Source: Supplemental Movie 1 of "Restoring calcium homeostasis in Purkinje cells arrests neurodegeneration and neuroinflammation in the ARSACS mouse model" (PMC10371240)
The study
The authors study ARSACS, a childhood-onset ataxia caused by loss of the protein sacsin. They use Sacs knockout mice and primary mouse cerebellar cultures containing Purkinje cells (large, branched neurons) with other neurons and astrocytes, and ask how sacsin loss affects Purkinje cells, including the transport of their organelles.

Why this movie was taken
It is the normal (Sacs+/+) control, to be compared with a matching movie of Sacs-/- cells. Cultures were infected at plating with a lentivirus carrying mtDsRed2, a red fluorescent protein that labels mitochondria, shown here in greyscale (bright = mitochondria). Purkinje cell dendrites were filmed at day 10 in culture with a 60x objective, one image per minute for 30 minutes; this file has 30 frames. Images were deconvolved, and for analysis were cropped and rotated so that the dendrite lies horizontally with the cell body towards the left. Single panel, no printed clock. The scale bar is unlabelled; it is probably 20 µm, as in the related figure.

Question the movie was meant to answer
Do mitochondria move along the dendrite of a normal Purkinje cell over half an hour, and if so, in which direction and how far?

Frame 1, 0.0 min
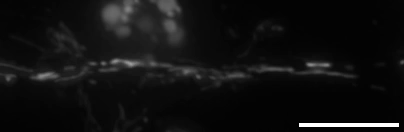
A Purkinje cell dendrite keeps its mitochondria spread along its length, so that ATP supply and calcium buffering stay close to its synapses. In neurons generally, kinesin and dynein, coupled to mitochondria through Miro and TRAK adaptors, haul them along microtubules. Dendritic microtubules have mixed polarity, so the direction of travel does not by itself identify the motor. Many mitochondria stay parked, and fission and fusion reset their lengths. Sacsin loss is known from other cells to disturb intermediate filaments and mitochondrial networks; this Sacs+/+ cell sets the normal level of traffic.

At the start, the dendrite is well stocked: mtDsRed2 marks elongated mitochondria lined up with its axis, overlapping in a nearly continuous chain toward the soma and thinning to a few isolated ones distally. Near the distal end of the chain, one bright mitochondrion, about 5 µm long if the bar is 20 µm, lies beside a thinner, longer one. Being separate from the dense bundle, it should be easy to track. The thread-like mitochondria off the shaft probably belong to side branches or to neighbouring neurons or astrocytes, and the large round bodies are probably an unhealthy or out-of-focus cell. One frame cannot tell which mitochondria are moving and which are docked.

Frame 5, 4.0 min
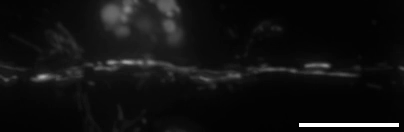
Most of this normal dendrite's chain stays docked while a few mitochondria shift, and the quickest changes come beyond its distal tip. At 1 min two faint threads, about 6 and 9 µm long, lie there for a single frame, probably stretched or fast-moving mitochondria, though a brief entry into focus would look the same. A small punctum beyond the bright distal mitochondrion goes about 1.5 µm somaward, then 3 µm distally by 2 min, if it is one organelle. By 4 min a new thread, about 7 µm long, reaches in from beyond the field to this punctum.

At the proximal break, two short mitochondria move about 2 µm distally by 1 min, as if joining the chain's near end, and dim, short ones partly refill the gap by 3–4 min. Just proximal, a long curved mitochondrion gives way to a compact, looped cluster, probably by bending or retracting; fission is unresolved.

The bright distal mitochondrion tilts slightly but ends within about 0.5 µm of its start, and its thin neighbour stays put. Off-shaft threads barely move, so drift does not explain these changes. Anchoring probably holds most of the chain while motors tug on smaller units.

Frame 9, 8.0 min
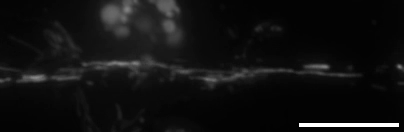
The normal dendrite's mitochondria are now moving in opposite directions at different places, and the longest movement is distal. The faint thread that had reached somaward by 4 min stays extended at 5 min, then withdraws: its near end retreats distally by about 4, 2 and 1 µm in successive minutes, brightening as it shortens. A motor pull is likely, though recoil of a stretched mitochondrion would look similar. The punctum it had touched stays parked until 7 min, then moves about 2 µm somaward by 8 min.

Proximally, the brightest cluster spreads at 5 min and creeps about 2 µm toward the soma by 8 min, resolving into closely apposed parallel mitochondria. This slow creep probably reflects brief pulls against tethers or crowded neighbours. Just distal to it, the looped cluster opens into straight, axis-aligned threads, which favours reversible bending without excluding fission or fusion. The break beyond it narrows as the main chain's near end reaches proximally, and a mid-chain gap closes by 6 min.

The bright distal mitochondrion shifts distally by just under 1 µm by 6 min, then returns, as expected for an organelle tugged while anchored. Off-shaft threads shift only about 0.3 µm, so most of this is real local movement.

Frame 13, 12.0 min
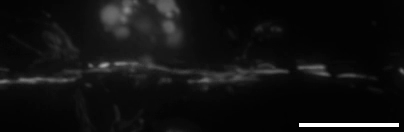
A small mitochondrion in this normal dendrite makes a short run toward the soma while its larger neighbours change connections. The distal punctum, after its first step, moves another 3 µm somaward by 9 min, about 5 µm in two minutes if it is the same organelle. By 10 min it is gone, and the bright distal mitochondrion ahead of it has a dim distal tail; the punctum may have joined it.

That bright mitochondrion itself moves about 1.5 µm somaward by 10 min, its signal bunched at the leading end, then lengthens again. It keeps a net shift of about 1 µm, unlike its earlier full return, so its anchoring probably gives or resets.

The narrow break between the main chain and the thin distal mitochondrion, hinted at by 7 min, is clear at 9 min and about 2 µm wide at 12 min, although the chain's tip briefly reaches back at 11 min. The thin mitochondrion parts by 11 min, leaving a gap of about 1.5 µm. Drp1-driven fission would explain this, but so would end-to-end mitochondria sliding apart. The distal part then extends faintly outward.

Proximally, the bright cluster spreads into a nearly continuous line, while the chain's near end resolves into short, bright units, by fission or bunching.

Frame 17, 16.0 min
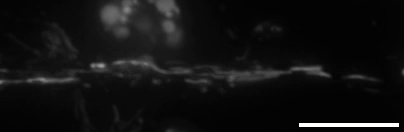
The normal dendrite is opening and resealing breaks in its mitochondrial chain within minutes. A mid-chain gap appears at 13 min, widens to about 3 µm at 14 min, then refills mainly from the distal side and is gone by 16 min. The arched mitochondrion proximal to it holds its end nearly still, so threads in the main bundle probably slide or stretch back toward the soma. Fusion could then join them, but overlapping ends would look the same. The bundle's crossing threads meanwhile settle into more parallel strands.

The bright distal mitochondrion again creeps toward the soma: its leading end advances about 1.3 µm, its trailing end only half as far, so it is stretched as if pulled from the front against a tether. With a late reach by the chain's tip, this closes the 12-min break. Its thin neighbour barely moves, while the fragment beyond shifts distally about 1 µm after 15 min. Those two now behave as separate organelles, however they parted. A faint distal thread at 13 min may be a mitochondrion passing quickly, but one frame cannot establish a run.

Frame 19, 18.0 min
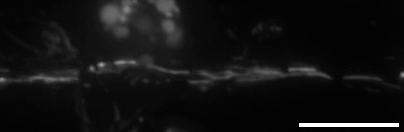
The normal dendrite's mitochondria are now separating into shorter units, most clearly near the proximal break. There, a bright dumbbell-shaped mitochondrion resolves by 17 min into two round bodies about 2 µm apart. Beside it, the long arched mitochondrion first thins mid-length, then parts by 18 min, leaving a bright 4 µm piece and a gap of about 2 µm. Thinning before separation fits stretching and constriction followed by Drp1-driven fission, though overlapping mitochondria sliding apart remain possible. The faint threads bridging toward the soma also withdraw, reopening the proximal break.

The bright distal mitochondrion's trailing end now catches up, moving about 1.2 µm toward the soma against 0.5 µm at the front. This recoil supports the earlier idea of stretching against a tether that gives. Its thin neighbour stays parked. A small punctum near the arch moves about 2 µm somaward in two similar steps, if it is one organelle. A faint thread appears beyond the distal fragment at 18 min, its origin unresolved.

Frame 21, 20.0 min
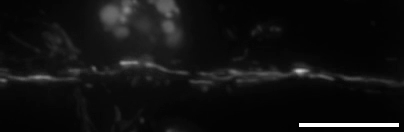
The normal dendrite's mitochondria are now compacting at one site and extending or rejoining at others. The bright distal mitochondrion, still about 6 µm long at 19 min, shortens to about 3 µm by 20 min and brightens. Both ends draw inward, so it probably contracts or folds onto itself, as if released from opposing pulls; tilting out of the image plane could look similar. Its thin neighbour stays parked. The fragment beyond merges with the faint distal thread and reaches somaward, cutting the intervening gap from over 2 µm to about 1 µm. Fusion is possible, but so is end-to-end overlap.

Near the proximal break, one round body stays nearly still while the other elongates and shifts about 1 µm distally by 19 min, then disappears by 20 min. It may have joined a neighbour or been carried away. A short bright segment now appears on the soma side of the break, with faint signal bridging it, but one-minute sampling cannot show whether these are the same organelle making a faster run.

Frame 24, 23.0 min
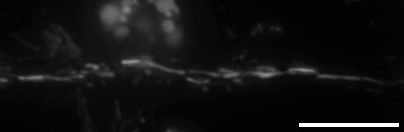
The normal dendrite's mitochondria are now rejoining along the distal shaft, while one crosses the proximal break. The short bright segment on the soma side of that break advances distally about 1.5–2 µm by 21 min and a similar distance by 22 min, reaching the remaining round body, if it is one organelle. With neighbouring threads it forms a looped cluster just short of the arch, whose own 18-min break fills by 22 min, by fusion or overlap.

The bright distal mitochondrion springs back from about 3 to 6 µm within the first minute, mostly by extending distally, and dims as it lengthens. Its shortening was therefore reversible, consistent with folding or tilting rather than division. Its thin neighbour, long parked, draws its near end about 1.5 µm distally after 21 min and meets the fragment beyond, forming one continuous thread by 23 min. The pair that parted around 11 min may have fused, though abutting ends would look the same.

Between 22 and 23 min, diffuse bundle threads gather into two bright clusters about 4 µm apart, probably by sliding and bunching. Nearer the soma, a bright mitochondrion creeps about 1.5–2 µm somaward after 21 min.

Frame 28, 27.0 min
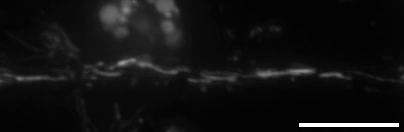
The normal dendrite's mitochondria are again exchanging neighbours, with one junction failing as others form. The distal thread that looked joined at 23 min, when it ran out of the field, breaks near its far end at 24 min and draws back at least 4 µm somaward by 25 min. By 26 min it has parted nearer the soma, leaving a gap of about 1 µm. The distal part's far end lies about 3 µm farther out, one of the larger one-minute shifts here, if it is the same organelle. Parting so soon suggests the two merely abutted, though brief fusion then fission is equally possible.

The two bundle clusters also pull apart: the proximal one loosens into parallel threads, opening a 3–4 µm gap by 25 min that a faint thread bridges by 26–27 min. The distal cluster and the long-tracked bright mitochondrion now form one continuous bright stretch, by contact or fusion.

The arch breaks narrowly at 24 min and refills by 26 min. The looped cluster beside it straightens and reaches beneath it, closing the space between them by overlap, while a new gap of about 3 µm opens nearer the soma at 27 min.

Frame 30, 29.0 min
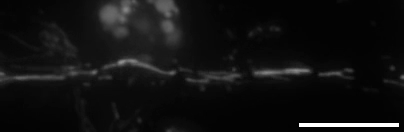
The normal dendrite ends with two of its larger displacements, in opposite directions. Distally, the faint thread reaches somaward to touch the long-parked mitochondrion at 28 min. By 29 min it has gone from a stretch of about 6 µm, leaving a short stub and a bright segment near the field edge. If that segment is the same organelle, its near end moved some 7 µm distally in a minute, enough to suggest a motor-driven run. Fission, contraction or loss of focus could also explain the change.

Proximally, the straightened thread reaches somaward by 28 min and closes the 27-min gap. Its distal end then withdraws, leaving a 2–3 µm piece behind and a narrow break beside the arch. Sliding with fission fits, but separation of overlapping mitochondria is equally possible.

The bright distal mitochondrion creeps under 1 µm somaward and loses its faint link to the bundle. Over the half hour, mitochondria move both ways, mostly a few micrometres, while the chain stays largely in place.

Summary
A Purkinje cell dendrite needs mitochondria along its length to supply ATP and buffer calcium near its synapses. In neurons generally, anchoring, motor transport on microtubules, and fission and fusion together set that distribution. In this Sacs+/+ dendrite, the mitochondrial chain stayed well stocked and largely in place while its parts shifted, stretched and changed neighbours, and a few smaller or thinner mitochondria travelled farther.

Short displacements and a reshaping looped cluster came first (0–8 min). Beyond the chain's tip, a faint thread reached in by 4 min and withdrew about 6–7 µm distally by 8 min, and a punctum ran about 5 µm somaward at 7–9 min. Breaks opened and often closed within minutes: a distal break widened at 9–12 min and closed by 16 min, and a mid-chain gap came and went at 13–16 min. The arched mitochondrion parted at 18 min, refilled by 22 min, then broke and refilled again at 24–26 min. The bright distal mitochondrion shortened at 20 min and re-extended by 21 min, ending about 4.5 µm nearer the soma than it began. A distal thread looked joined at 23 min and had parted by 26 min. The largest apparent one-minute displacement, about 7 µm distally, came at 28–29 min.

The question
Yes, mitochondria move in this normal dendrite, in both directions and mostly by 1–3 µm at a time. The clearest somaward case is the bright distal mitochondrion, which creeps about 4.5 µm overall (compare 0, 8, 18 and 29 min). Off-shaft structures also shift 0.5–1.4 µm somaward by the end, so drift could explain only part of this. Two longer movements continue across successive frames: the thread that withdraws distally at 5–8 min and the punctum that runs somaward at 7–9 min, each 5–7 µm if one organelle was followed. A segment that crosses the proximal break distally at 20–22 min, by about 3–4 µm, and the single jumps of about 3 µm at 26 min and 7 µm at 29 min are less certain. No mitochondrion is followed along the whole dendrite. Crowding and one-minute sampling may hide fast runs, and one dendrite cannot give a typical rate or show what sacsin does.

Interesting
1. The bright distal mitochondrion moves like an inchworm: its front leads at 13–16 min and its rear catches up by 18 min. A motor may be pulling against an elastic or slipping tether. I am moderately confident. Syntaphilin, the axonal anchor, is reported absent from dendrites, where VAP helps hold mitochondria to actin (PMC10766606). Imaging every 1–2 s while disrupting Miro, VAP or actin would test this.

2. The same mitochondrion changes from about 6 to 3 to 6 µm between 19 and 21 min, with its total signal nearly unchanged. This could be folding, contraction or tilting; the length change is clear, but its cause is not. Fast z-stacks with a calcium or membrane-potential reporter would separate shape change from tilt and test for a physiological trigger.

3. Breaks recur near the proximal site where off-shaft threads meet the shaft (0, 18 and 27 min). It could be a branch point or crossing neurite where transport or anchoring changes. I have low confidence. A membrane or calbindin label would show the anatomy, and photoactivatable matrix GFP would distinguish fusion from contact when the chain rejoins.

